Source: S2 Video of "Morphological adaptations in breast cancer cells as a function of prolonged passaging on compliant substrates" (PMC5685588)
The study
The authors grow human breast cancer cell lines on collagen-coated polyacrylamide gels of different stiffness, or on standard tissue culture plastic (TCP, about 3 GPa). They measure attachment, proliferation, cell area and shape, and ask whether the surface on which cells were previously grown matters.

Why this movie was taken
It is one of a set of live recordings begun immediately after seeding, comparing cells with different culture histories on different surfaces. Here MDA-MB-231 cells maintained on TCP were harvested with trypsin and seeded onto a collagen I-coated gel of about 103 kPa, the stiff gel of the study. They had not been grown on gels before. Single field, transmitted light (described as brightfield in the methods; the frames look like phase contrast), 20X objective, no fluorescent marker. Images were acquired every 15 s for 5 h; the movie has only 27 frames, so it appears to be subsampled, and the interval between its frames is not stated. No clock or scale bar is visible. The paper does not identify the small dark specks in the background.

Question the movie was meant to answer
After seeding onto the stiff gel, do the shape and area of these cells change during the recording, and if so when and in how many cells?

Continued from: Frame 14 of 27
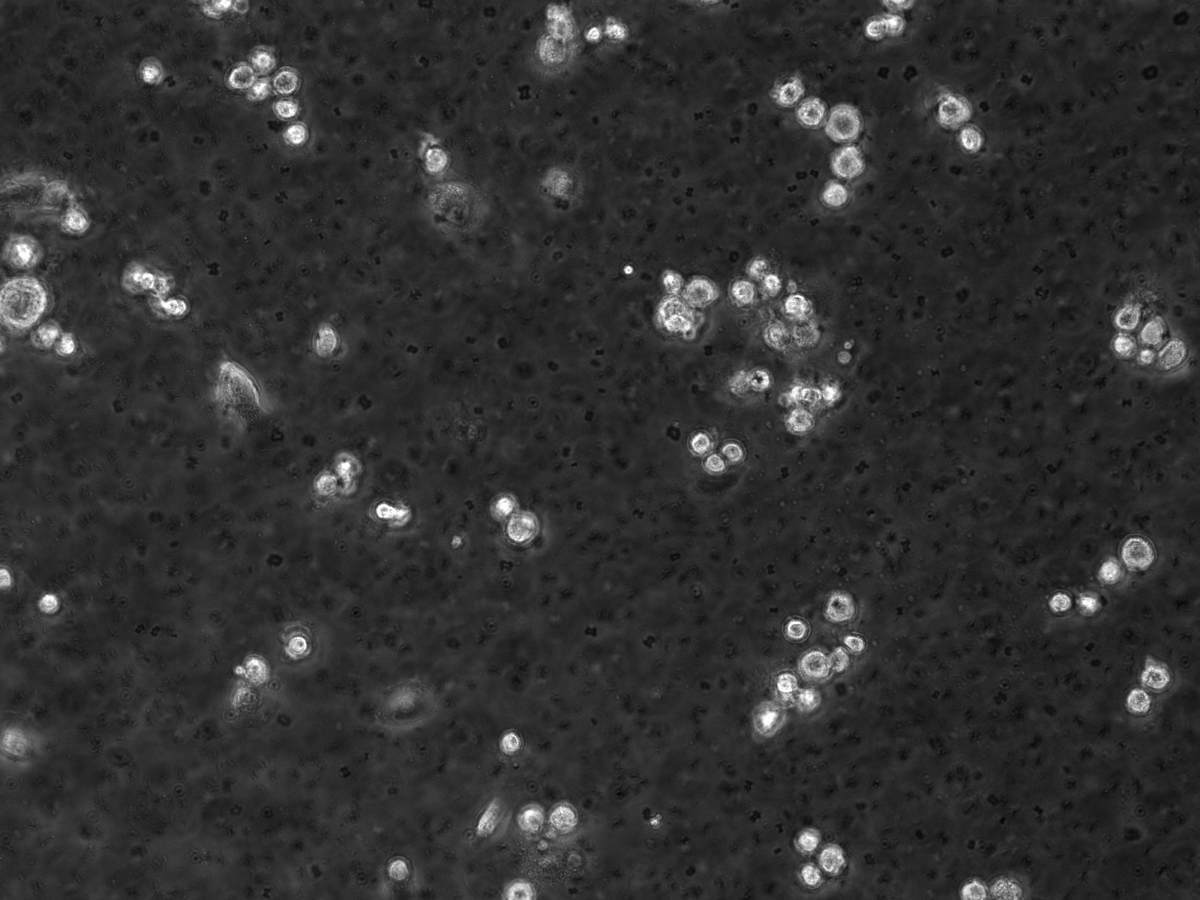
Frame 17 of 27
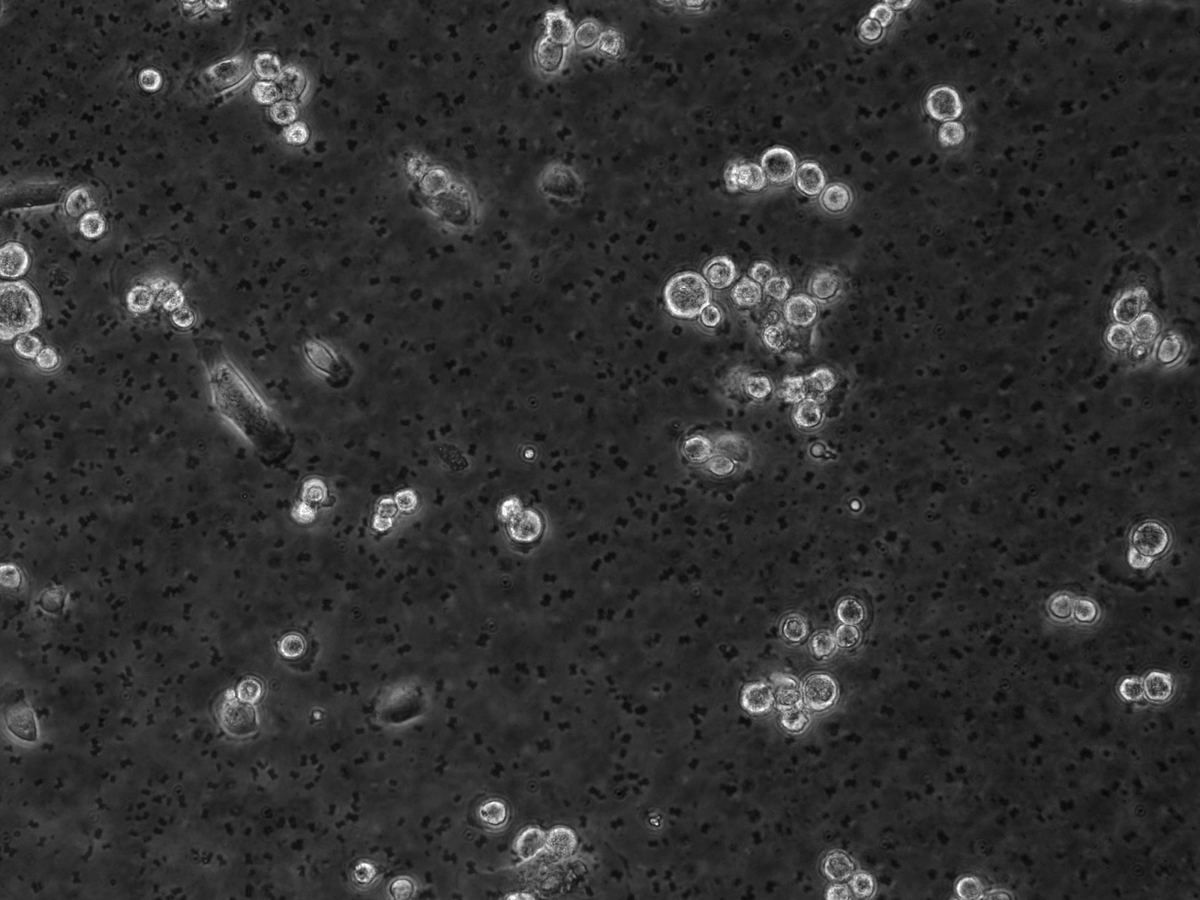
More MDA-MB-231 cells are going from anchorage to spreading, and several already spread are elongating, probably as actin pushes one end forward while adhesions restrain the other. The crescent-shaped cell has lengthened into a broad strap with a dark, thin leading end. Its small neighbour, which had re-rounded, flattened again and is now a spindle with a similar apron. A cell in the top-left group has stretched out, one of the trio below the aggregate has flattened, and a small sphere near the left edge has become a dim, thin cell. The lone upper-middle cell, fixed in place since frame 3, is now a flat, dark disc, which supports anchorage before spreading. The bottom giant has become a broad sheet with a sharp, taut margin, so it is spreading rather than damaged.

Focus shifted to the gel surface in this frame, revealing thin margins, including faint lamellae around a small left-hand clump and beside the large cell of the right-edge chain; when these began is unclear.

A neighbour has flattened against the upper-left disc, giving the two a joint, elongated outline and making damage less likely than I suggested. Spreading is still reversible: the spindle near the bottom giant shortened and rounded up. Most cells remain round, and the upper-right chain still swings freely, so firm anchorage probably remains limiting.

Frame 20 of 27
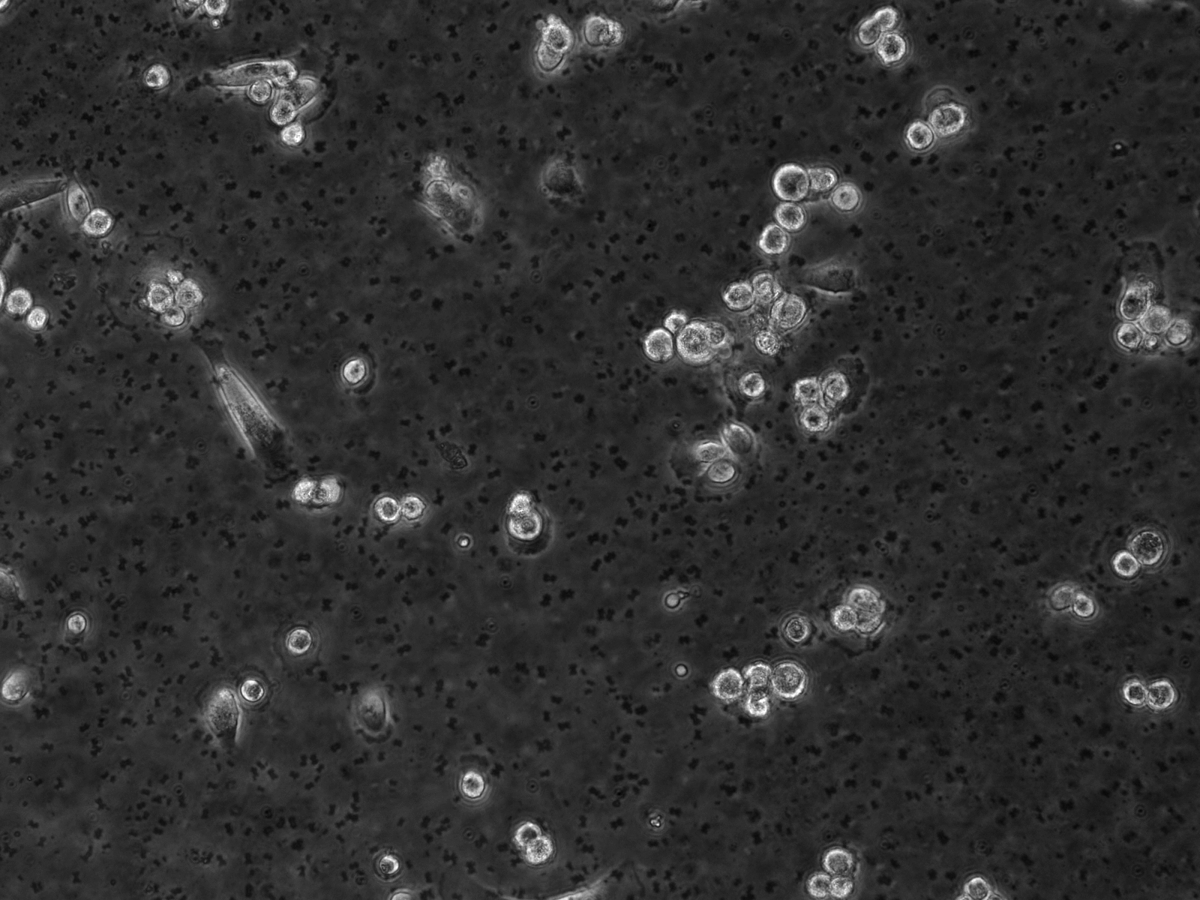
More of these cells are now spreading while still touching unspread neighbours, so loose cell-cell contact does not prevent adhesion to collagen. A round cell on the right of the central aggregate dimmed, flattened and then lengthened into a wedge with a thin margin, probably as actin-driven protrusion became concentrated along one axis. The top-left group's stretched cell has lengthened further, a neighbour has elongated, and the trio below the aggregate has widened. Thin aprons also border the clump just above that trio and the right-edge group, and the faint lamella around the small left-hand clump now spans about three rounded-cell widths.

The strap-shaped cell has narrowed and gained lengthwise ridges, which fits contractile tension between end adhesions. The spread bottom giant has slid mostly out of view, leaving only its concave trailing edge.

Adhesion remains reversible: the strap's small neighbour has rounded up again and shifted, the thin cell near the left edge has re-rounded, and the lower-left-of-centre disc pulled in toward one end before starting to flatten again. The former spindle beside the giant is moving away with a thin lamella ahead of its bright, round body, so not every round cell is unattached. Many cells remain spherical, and the upper-right chain has folded toward the aggregate, still poorly anchored along much of its length.

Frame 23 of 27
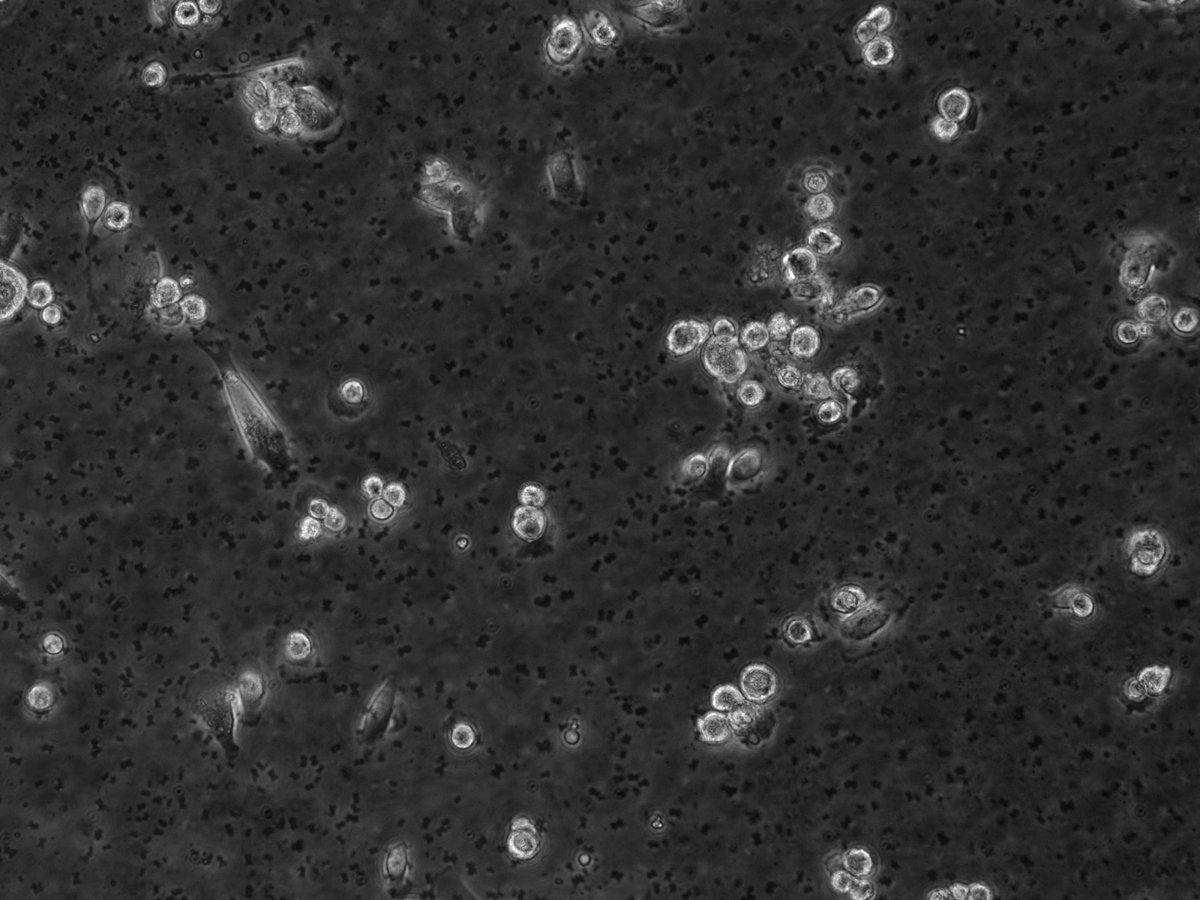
MDA-MB-231 cells are now spreading in several places at once, probably as integrin-collagen bonds become numerous enough to support actin-driven lamellae even within clumps. In the small clump right of the lower centre, one cell flattened quickly into a broad oval with a thin margin. The clump below it gained a dark apron, the top cell of the right-edge group broadened, and a top-left neighbour flattened. Several singles show thin fringes too. The trio below the aggregate has moved from a cluster into a line, its cells probably pulled apart as each gained its own grip.

Established cells are polarizing: the lower-left-of-centre single is now a spindle, and the upper-middle disc has elongated. The top-left stretched cell has drawn its body toward the far side of its group, leaving a long, thin tail still fixed where it had been and pointing at a lone round cell; this is probably a retraction fibre. The wedge beside the aggregate, however, rounded up and then partly re-elongated, so its adhesions were not yet stable. The upper-right chain swung again before joining the aggregate; its end cell now has a faint apron and has stopped moving, suggesting late anchorage. Many cells remain spherical.

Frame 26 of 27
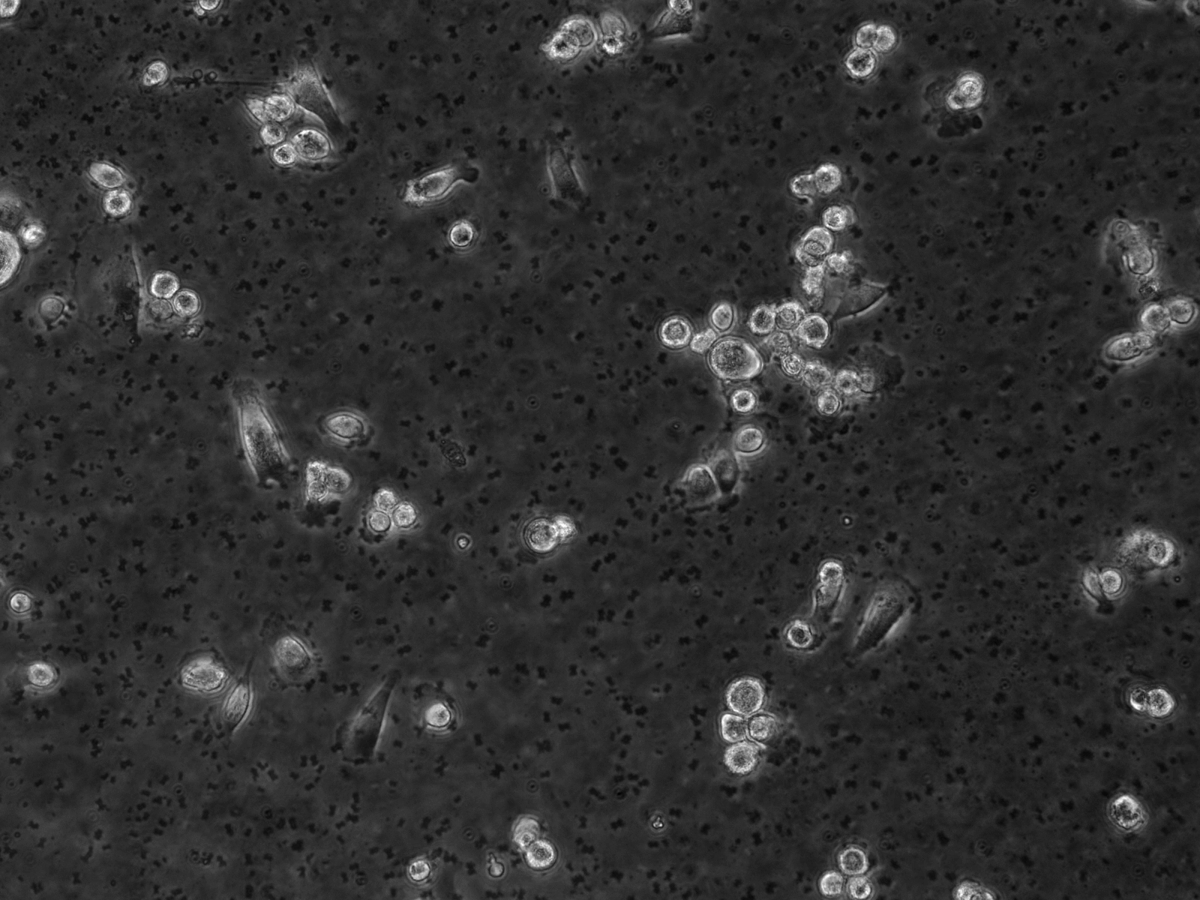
The spreading MDA-MB-231 cells are cycling between extension and retraction as they polarize, probably because new lamellipodia form faster than their adhesions stabilize. The strap-shaped cell shows this best: its long upper end pulled in and the body shortened while the lower end held, then a broad, dim lamella grew from the same upper end. The wedge beside the aggregate flattened again, into a triangular fan; the strap's small neighbour, round after its last retraction, widened into an oval with a thin fringe; and the top-left cell that left a tail reopened as a broad, streaked fan.

Spreading is also recruiting new cells. A small clump below the strap flattened behind a dark apron, and an upper-right pair extended a large lamella. Right of the lower centre, the flattened oval became a tapered, polarized cell and separated from its neighbour. The two cells flattened together at the upper left also parted: one tapers behind a dark lamella, while the other has rounded into a bright sphere.

Others lost ground too: the flattened top-left neighbour and one cell of the trio rounded up, a lower-left cell that had drawn out to a point shrank to an oval, and the lower clump's apron largely vanished. The upper-right chain's end cell has lost its faint apron yet has barely moved while the next cell swung beside it, so it may hold without spreading. Many cells remain spherical.

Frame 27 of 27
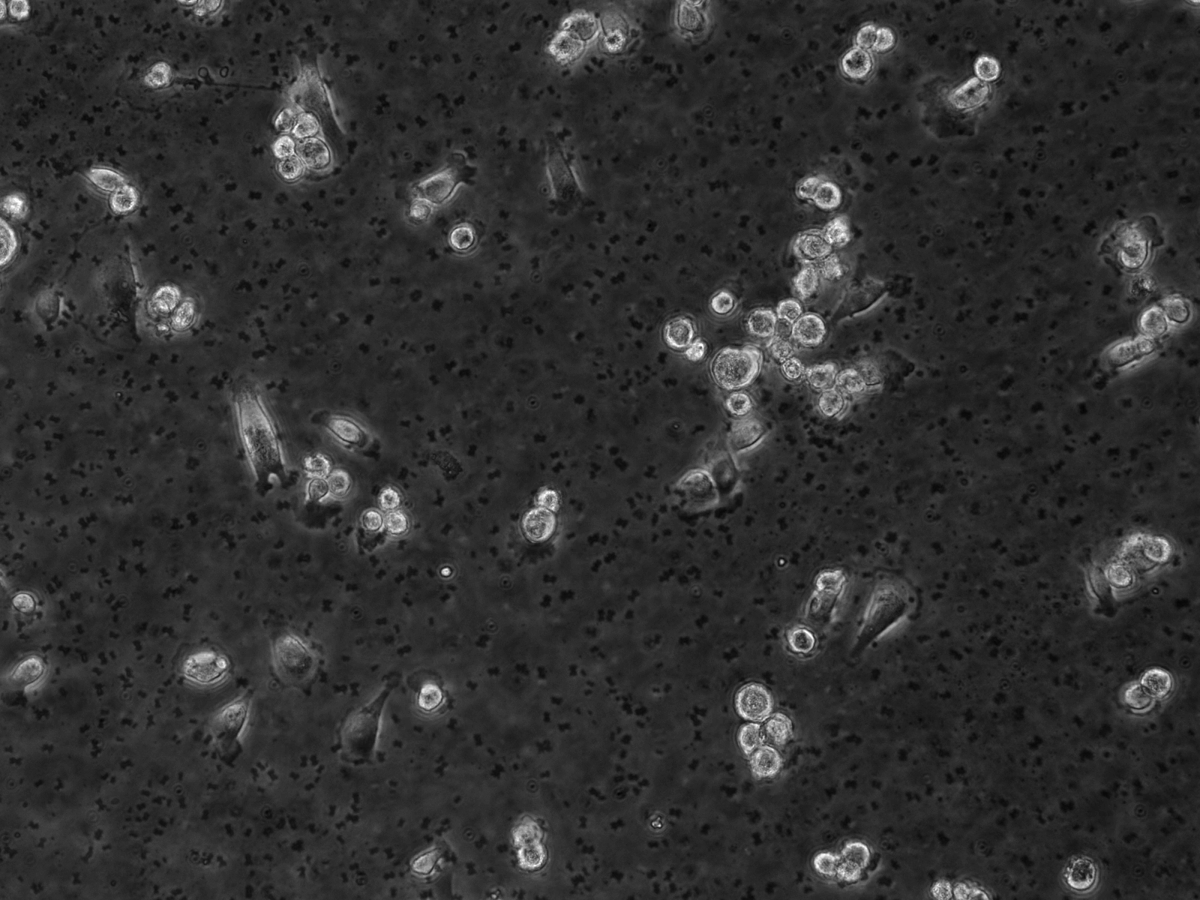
Spreading MDA-MB-231 cells are still gaining ground, and some that retracted have recovered, probably because they kept enough integrin-collagen bonds to restart actin-driven protrusion. The trio cell that had rounded up is again a thin wedge, and a cell at the lower left edge that had flattened earlier and then rounded has flattened again. The oval beside the strap has stretched into a lens with aprons at both ends, a round single at the bottom, left of centre, has opened a lamella, and two small round clusters show dark fringes. The spindle at lower left has shortened its upper tail and broadened below, which fits a polarized cell advancing. A flattened cell at the top edge now looks rounded, so retraction probably continues.

Shape and area therefore do change, asynchronously, clearly from about frame 10, in a growing minority; many cells end spherical, especially in clumps. This movie alone cannot separate the effects of stiffness, collagen and plastic history.

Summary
MDA-MB-231 cells arrive rounded after trypsin. To spread, they must grip collagen, presumably through integrins, then push actin-driven lamellae outward while adhesions resist contraction. If the 27 frames span 5 h evenly (my assumption), each step is about 11.5 min.

In frames 1–3 (to about 25 min), nearly all cells were round, and most drifted or regrouped. Drift then fell: between frames 1 and 2, roughly three quarters of cell positions had no cell within about one cell width in the next frame, but by frames 7–8 only about a sixth. By frames 4–6 (35–60 min), some cells held position while neighbours moved past, suggesting anchorage before spreading. By frame 10 (about 1.7 h), a few had thinned into granular aprons; by frame 12 (2.1 h), discs, a fan and a spindle were present. From frames 14–17 (2.5–3.1 h), some cells polarized, including the strap-shaped cell, and the bottom giant spread into a sheet that later slid out of view. Frames 20–27 (3.6–5 h) brought spreading at clump edges, new lamellae in single cells and repeated retraction and recovery. Anchorage is probably one limit on progress, since many poorly held cells stayed round, but adhesions were not imaged. In a one-hour assay elsewhere, this line bound fibronectin best, and of the lines tested only MCF7 adhered well to collagen (PMC3146943).

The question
Yes, shape and area change, but only in some cells and asynchronously. Frames 1–4 show almost only compact spheres; spreading is clear by frames 10–12, in perhaps a tenth of cells, and more frequent in frames 20–27. At frame 27, roughly a quarter to a third look flattened or carry a lamella, by eye; many others remain spherical.

The movie answers the descriptive question partly. Drift, clumping, lamellae hidden by bright round bodies and absent calibration prevent exact counts, areas or onset times. The companion recordings place it in between: plastic-grown cells on plastic mostly carry lamellae by frame 5 of 27, cells already adapted to the 103 kPa gel are mostly flat by the end, and plastic-grown cells on the 1 kPa gel show no clear spreading. Several of those soft-gel cells keep their places while round, so holding position alone does not lead to spreading. This fits roles for both surface and culture history, but each is one field, with differing cell density and frame intervals that are not stated.

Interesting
1. Spreading is reversible. The wedge beside the aggregate, the strap's small neighbour, the lower-left-of-centre disc and a trio cell flattened, rounded or pulled in, and flattened again; one cell of the upper-left pair flattened and then became a sphere. Adhesions may turn over before maturing. I am confident of the shape cycles, less of the cause. Test: image paxillin and F-actin live, with and without Rho-kinase or myosin inhibition.

2. Clumped cells spread outward from their free edges while neighbours stay round (frames 20–27). Contact may delay spreading, or adhesive cells may lead the clump. Lamellae under clumps could be missed: a faint one beside a left-hand clump, visible from frame 17, reaches about three rounded-cell widths. A single with a bright, round body also crawled about four cell widths between frames 17 and 27, with a thin lamella ahead in several frames. Roundness therefore underestimates attachment. Test: compare tracked singles with clumps of known size, using a membrane label.

3. Strand-like material spans the central aggregate in frames 3–12 and is gone by frame 13; it could be DNA or debris. A different thread, from beside a round cell to the top-left group, formed in frames 21–23 as a stretched cell drew its body away, so it is probably that cell's retraction fibre. Test: DNase treatment with DNA dye for the strands; membrane and actin labels for the thread.

